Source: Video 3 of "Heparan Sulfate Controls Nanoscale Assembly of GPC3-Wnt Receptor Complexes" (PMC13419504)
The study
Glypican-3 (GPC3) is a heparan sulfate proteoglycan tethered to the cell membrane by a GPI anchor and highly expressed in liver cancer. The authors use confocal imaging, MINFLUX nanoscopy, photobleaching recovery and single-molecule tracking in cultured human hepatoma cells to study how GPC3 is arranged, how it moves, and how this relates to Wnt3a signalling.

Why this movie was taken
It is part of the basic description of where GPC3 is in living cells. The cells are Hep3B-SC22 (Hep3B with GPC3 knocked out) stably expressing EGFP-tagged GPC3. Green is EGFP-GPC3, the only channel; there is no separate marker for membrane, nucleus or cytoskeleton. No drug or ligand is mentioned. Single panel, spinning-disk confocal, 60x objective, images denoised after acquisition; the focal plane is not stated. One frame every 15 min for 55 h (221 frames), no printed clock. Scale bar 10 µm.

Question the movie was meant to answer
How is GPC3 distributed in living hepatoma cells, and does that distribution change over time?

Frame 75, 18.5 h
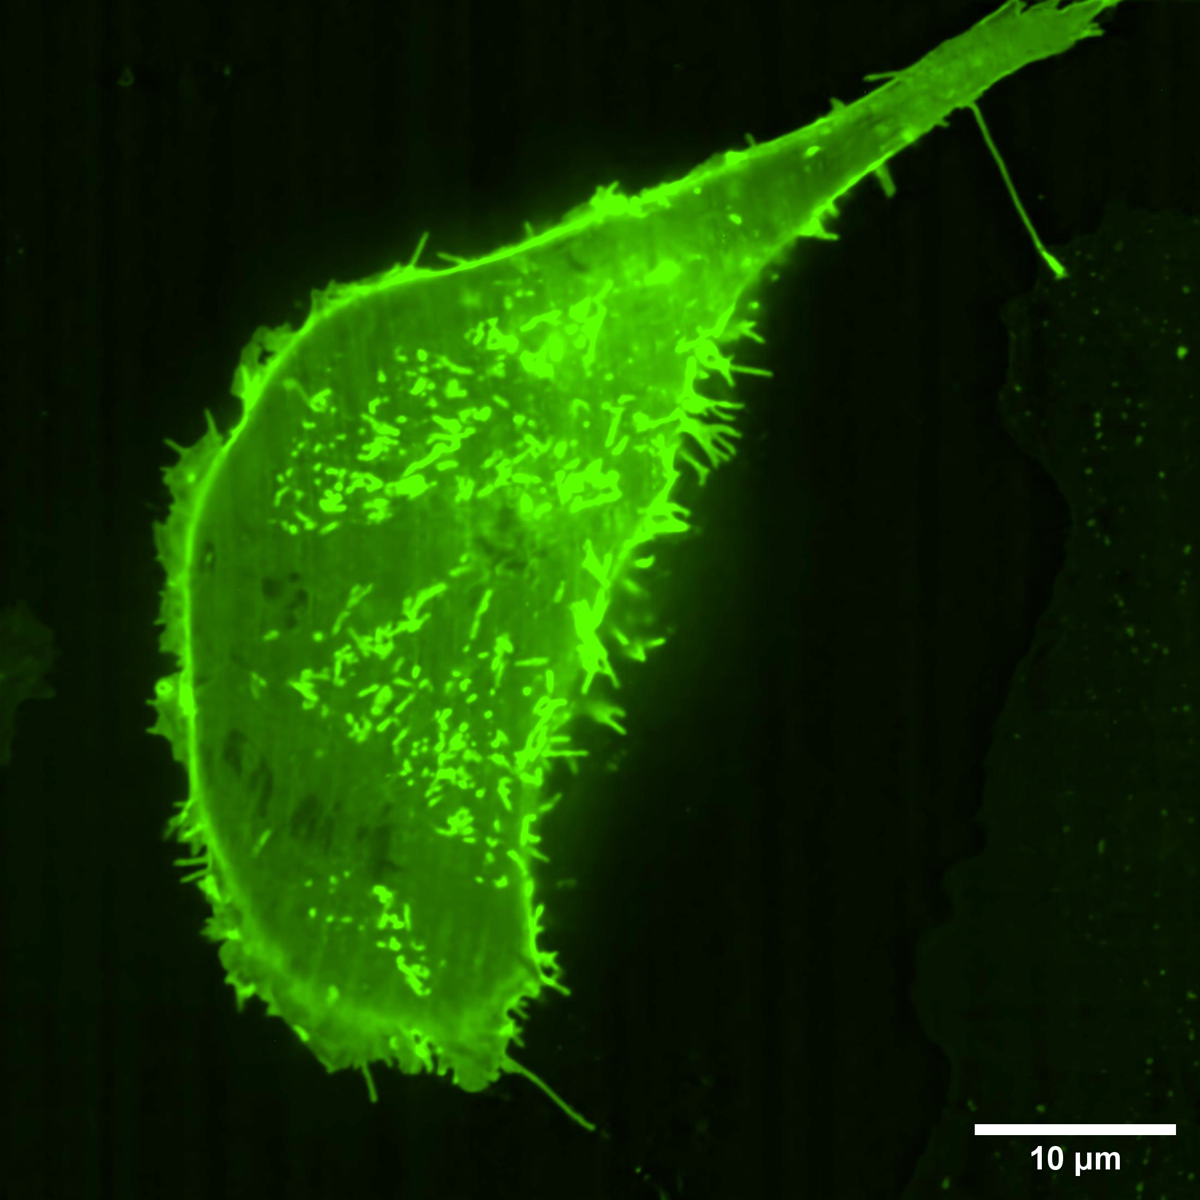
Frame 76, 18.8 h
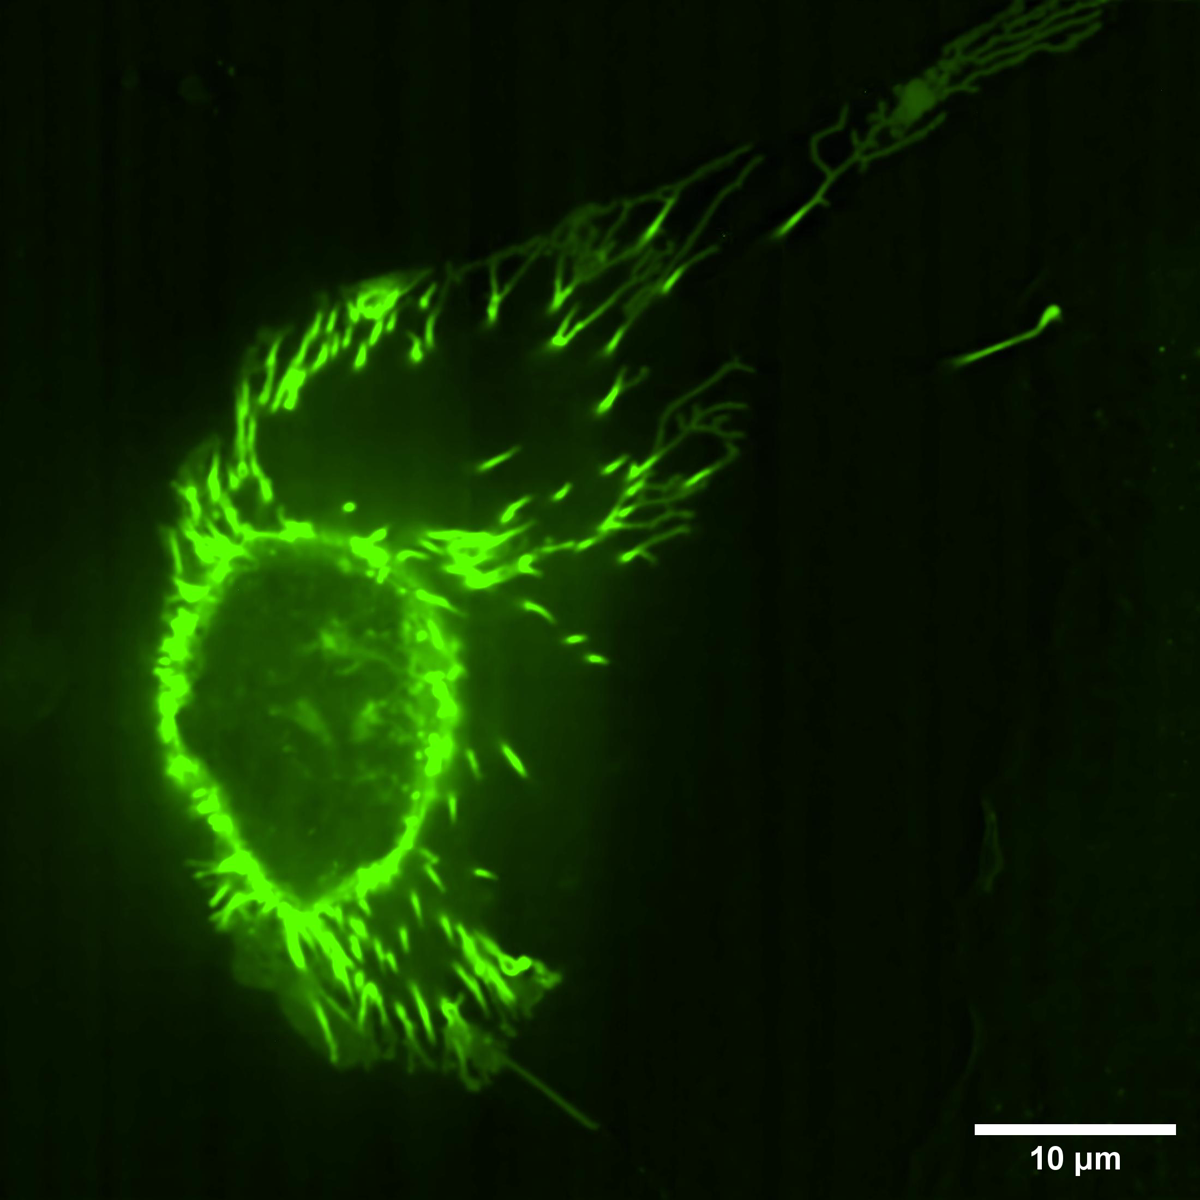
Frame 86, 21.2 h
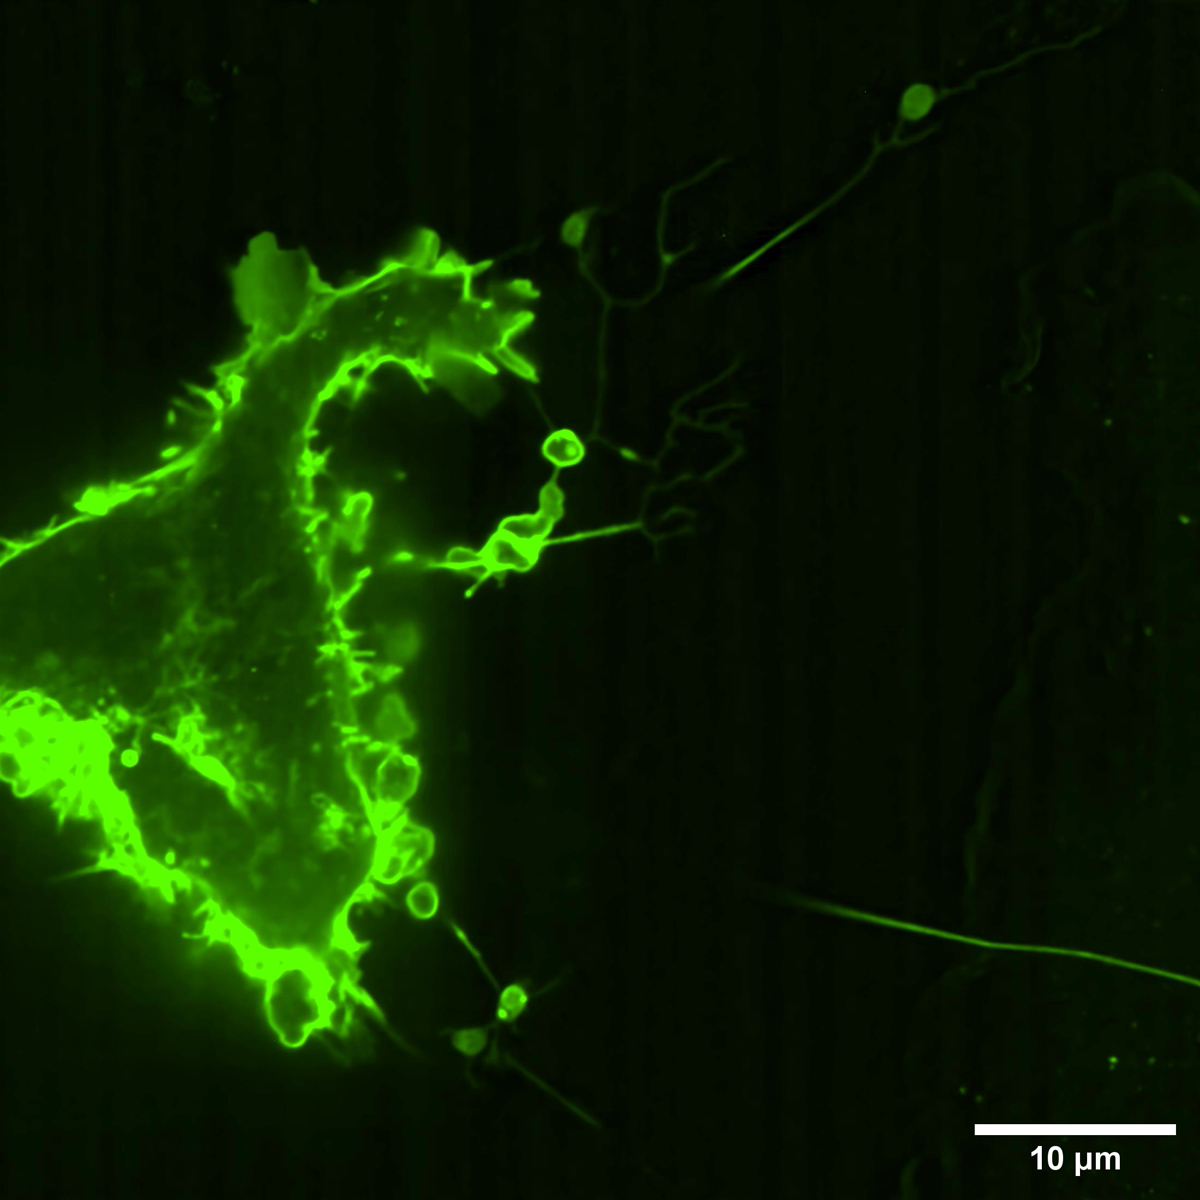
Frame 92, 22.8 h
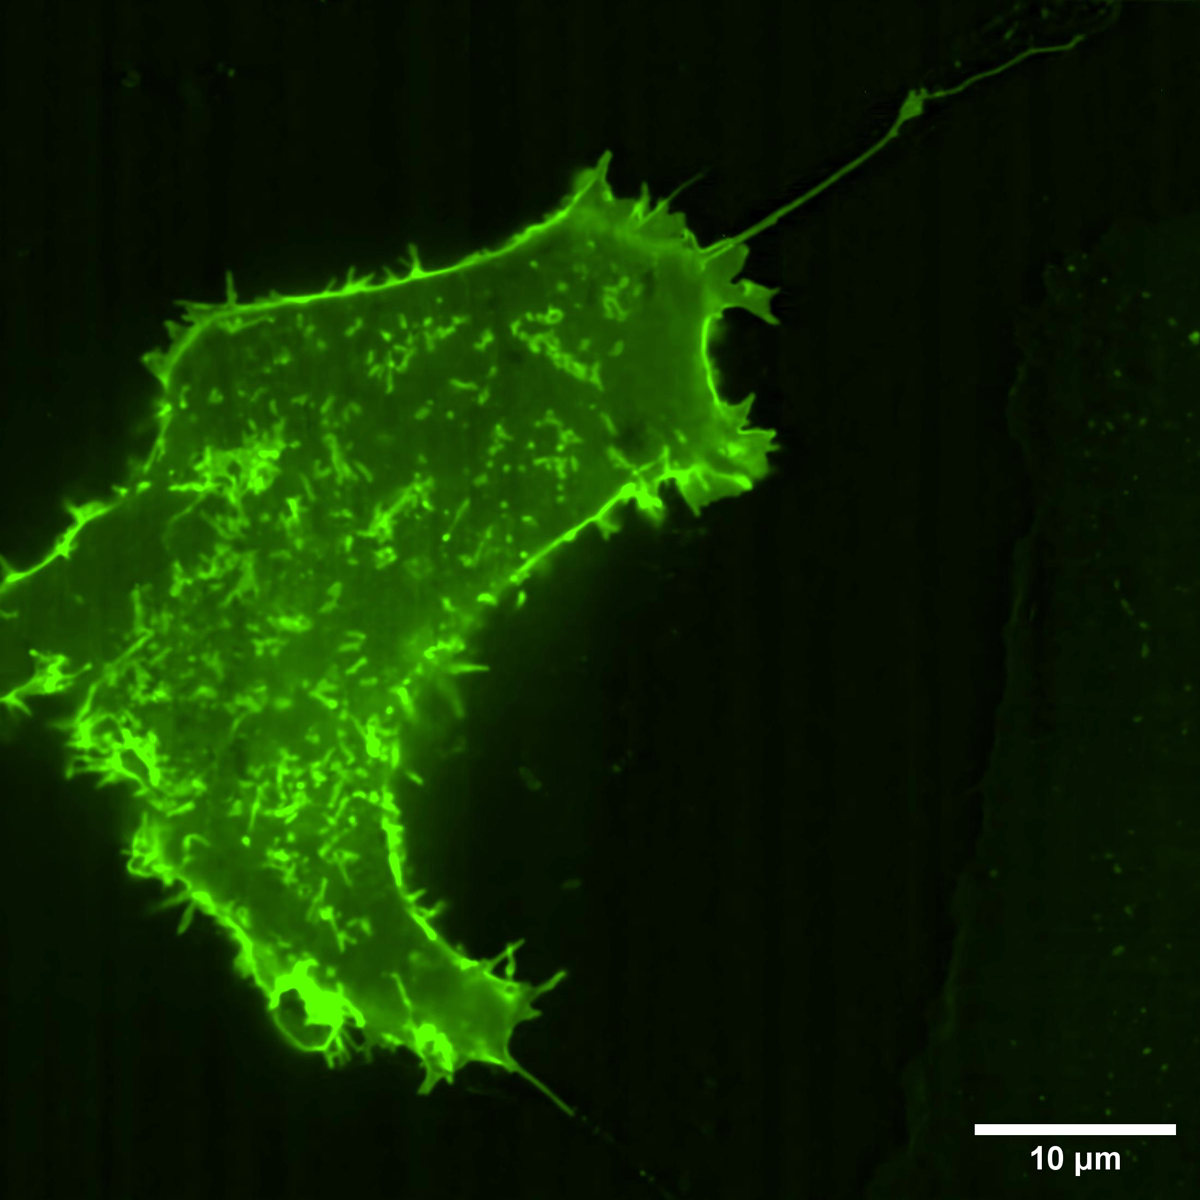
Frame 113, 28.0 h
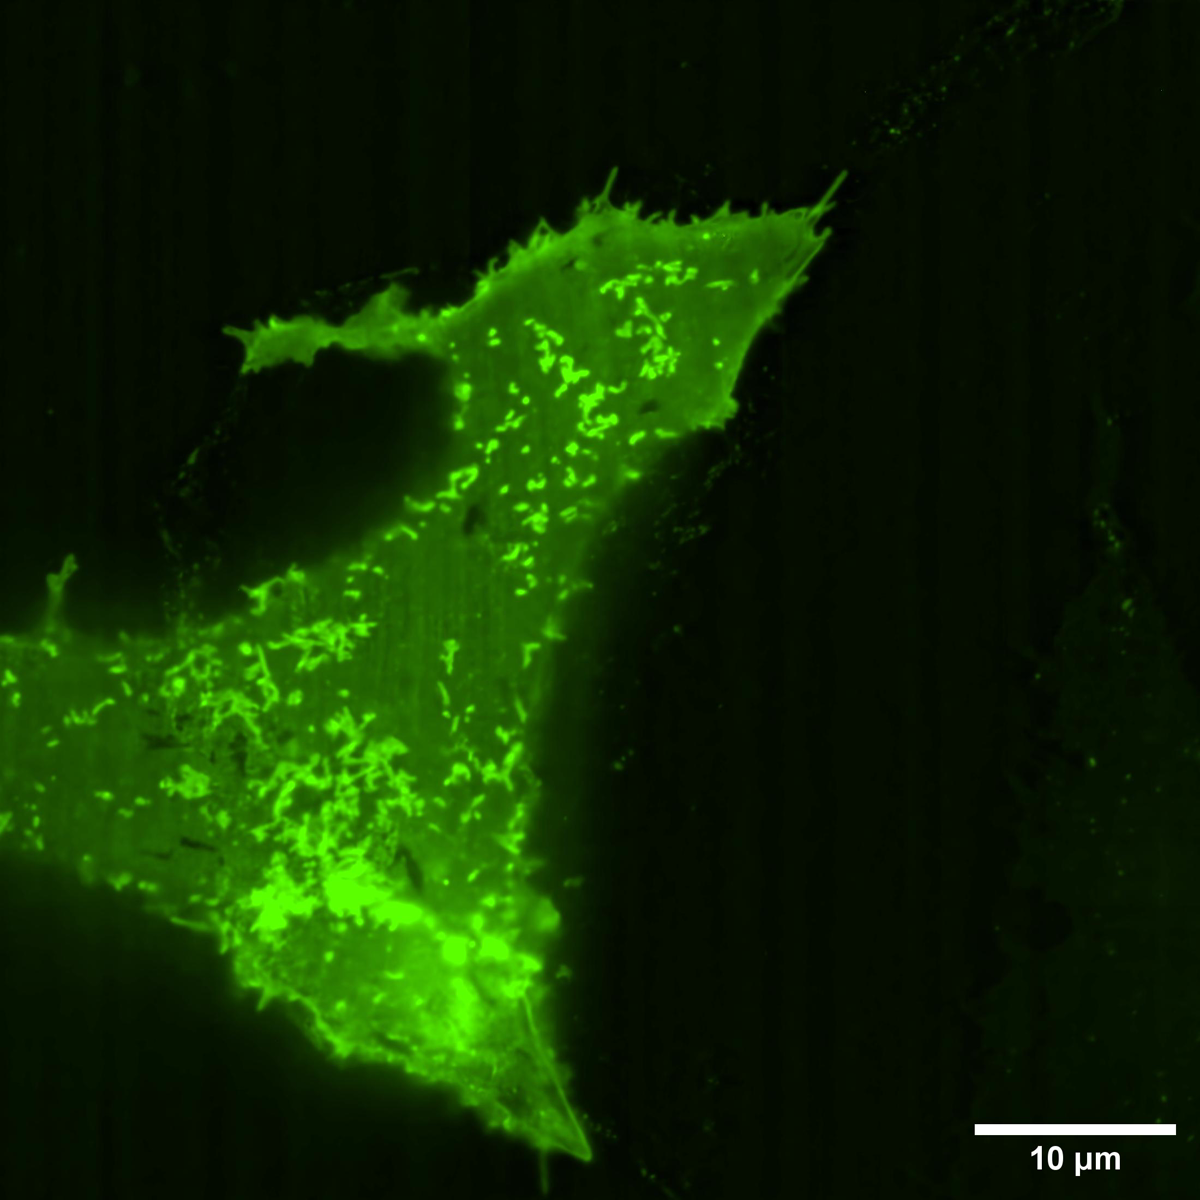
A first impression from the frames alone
The respread cell reuses its earlier arm track and lower anchor after rounding. Seen: the arm that shoots out at 34.2-34.8 h runs nearly along the path the earlier arm occupied until 18.5 h, about 16 h before. The sharp lower corner from about 26 h sits close to the old hook tip. At 34.5 h the growing arm has a leaf-like lobe on a narrow neck with a fine filament ahead of it on the old dotted trail. Known: retraction fibres guide respreading just after mitosis. Inference: here guidance seems to last far longer, through deposited membrane, matrix, or a residual tether along which the lobe moves. The notes propose trail guidance but do not compare the old arm with the new one.

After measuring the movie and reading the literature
Cell arm regrows along its own old trail
In one liver cancer cell that had rounded up and spread again, a single new arm grew over the dotted residue of an earlier arm, about 8 hours after the last visible thread to it had gone; whether the residue steered it was not tested.

This is one arm in one cell, and the tests that would show cause (many cells, bare substrate beforehand, stripped trails) cannot be run on this paper's movies.

The cell holds a long upper-right arm for 18.5 h, then rounds abruptly and leaves branched retraction fibres on the arm's site (frames 75-76). By frame 84 most of these have given way to dots and one strand remains. The cell respreads in frames 86-92 along surviving fibres, as described after mitosis; a division is not proved. The last strand shortens and is gone by frame 105, about 26 h.

For about 8 h the track is a field of fixed dots: 39 of 41 lie within the old arm's outline, and 95% of those within 3 px of a former fibre against 74% for random arm pixels. A median of 31 frames shows no thread between cell and dots, while the same measurement finds the earlier thread. The first reader's residual tether is therefore not supported at this sensitivity.

At 34.25-34.75 h the corner sends out a filament, a leaf-like lobe and then an arm about 15 µm long. After drift correction 95-100% of its new area in frames 139-141 falls inside the arm outline of frame 75, and turning it about its base gives a best fit within 5 degrees of its true direction. The lower corner also returns to within about 0.5-2.5 µm of the old tip, which is weaker evidence.

Several results weaken the guidance reading. The corner already pointed roughly along the track just before growth. The tip leaves the track at frame 149. Of 12 fast advances in frames 107-175, eight were mostly on old footprint, two of them this arm, and four were not. Whole-cell tests disagree: an uncorrected one gives chance or below, a corrected one gives an excess. After frame 142 fresh ground is hardly enriched (11% against 7%). A substrate feature cannot be excluded because the first arm was there when filming began.

The reuse of the path is seen; guidance by residue is inferred, at about 0.6. The source paper shows this cell in Fig. 5D, with the arm before and after, but says nothing of it in the passages read. The principle is established: protrusion over stationary vesicle trails, footprints that draw cells back, respreading along retraction fibres. What is left as new is one example of their combination: an arm's path reused about 16 h after withdrawal and 8 h after the last visible tether.

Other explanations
1) Coincidence plus cell geometry. For: n = 1; the corner pointed 49-62 deg near the trail base; whole-cell tests disagree. Against: the bend and sharp angular fit. About 0.22.
2) Pre-existing substrate feature (scratch, coating stripe) guiding both arms. For: the first arm is already there at frame 1, so no bare view exists. Against: no line seen beyond the arm's outline; dots match the fibre zone. About 0.14.
3) Residual tether along which the lobe moves. For: a strand is present until f104. Against: none in single frames or a 31-frame median, with positive control. A GPC3-free or very faint thread remains possible. About 0.04.
4) Ordinary respreading on intact retraction fibres: fits f86-92, not the arm at 34 h. Mitosis itself is not shown (no DNA marker, one plane).
5) Stage drift or splice: excluded for f75-149 as a cause of the overlap.

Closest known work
Nearest: PMC7190671 (opened; Sung 2020): HT1080 cells (186 cells, 31 movies) extend protrusions toward and over mostly stationary CD63-positive dots, some linked to retraction fibres. Differs: exosome marker, migrating cells, no rounding, no rebuilding of one lost arm.
PMC8257581 (opened; d'Alessandro 2021): MDCK and Caco2 (milder in RPE1) leave long-lived footprints that draw cells back, with oscillation periods up to 20 h; with controls. Differs: whole-cell movement on patterned substrates, division blocked.
PMC9091308 (opened): breast cancer cells follow hyaluronan-coated vesicle trails. Differs: follower cells.
PMC7614879 (opened; Ganguli 2023): daughters respread along retraction fibres into the mother's footprint. Same for f86-92; differs in being immediate and on intact fibres.
PMC9786993 (search abstract only): retraction fibres bear migrasomes. One search on glypican-3 and trails found no such paper.
Left as new: the combination of rounding, loss of the visible tether, and reuse of one arm's fragmented residue hours later, in a single example.

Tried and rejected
Uncorrected overlap with the broad f60-75 footprint (97.5-100% for f139-141) was too easy; replaced by the drift-corrected frame-75 arm. Debris cross-correlation gave unreliable drift; replaced by single-speck matching, used to about f175. My first statement that the cell shows no general footprint preference rested on an uncorrected test; a corrected test of large advances points the other way, partly because it counts ground the cell had just vacated, so I claim neither. Dot brightness varies strongly between frames, probably with focus, so no decay rate. Fibre-to-dot match redone with drift correction. Lower-corner 'anchor reuse' kept only as approximate. A role for GPC3 is untestable, as it is the only label.

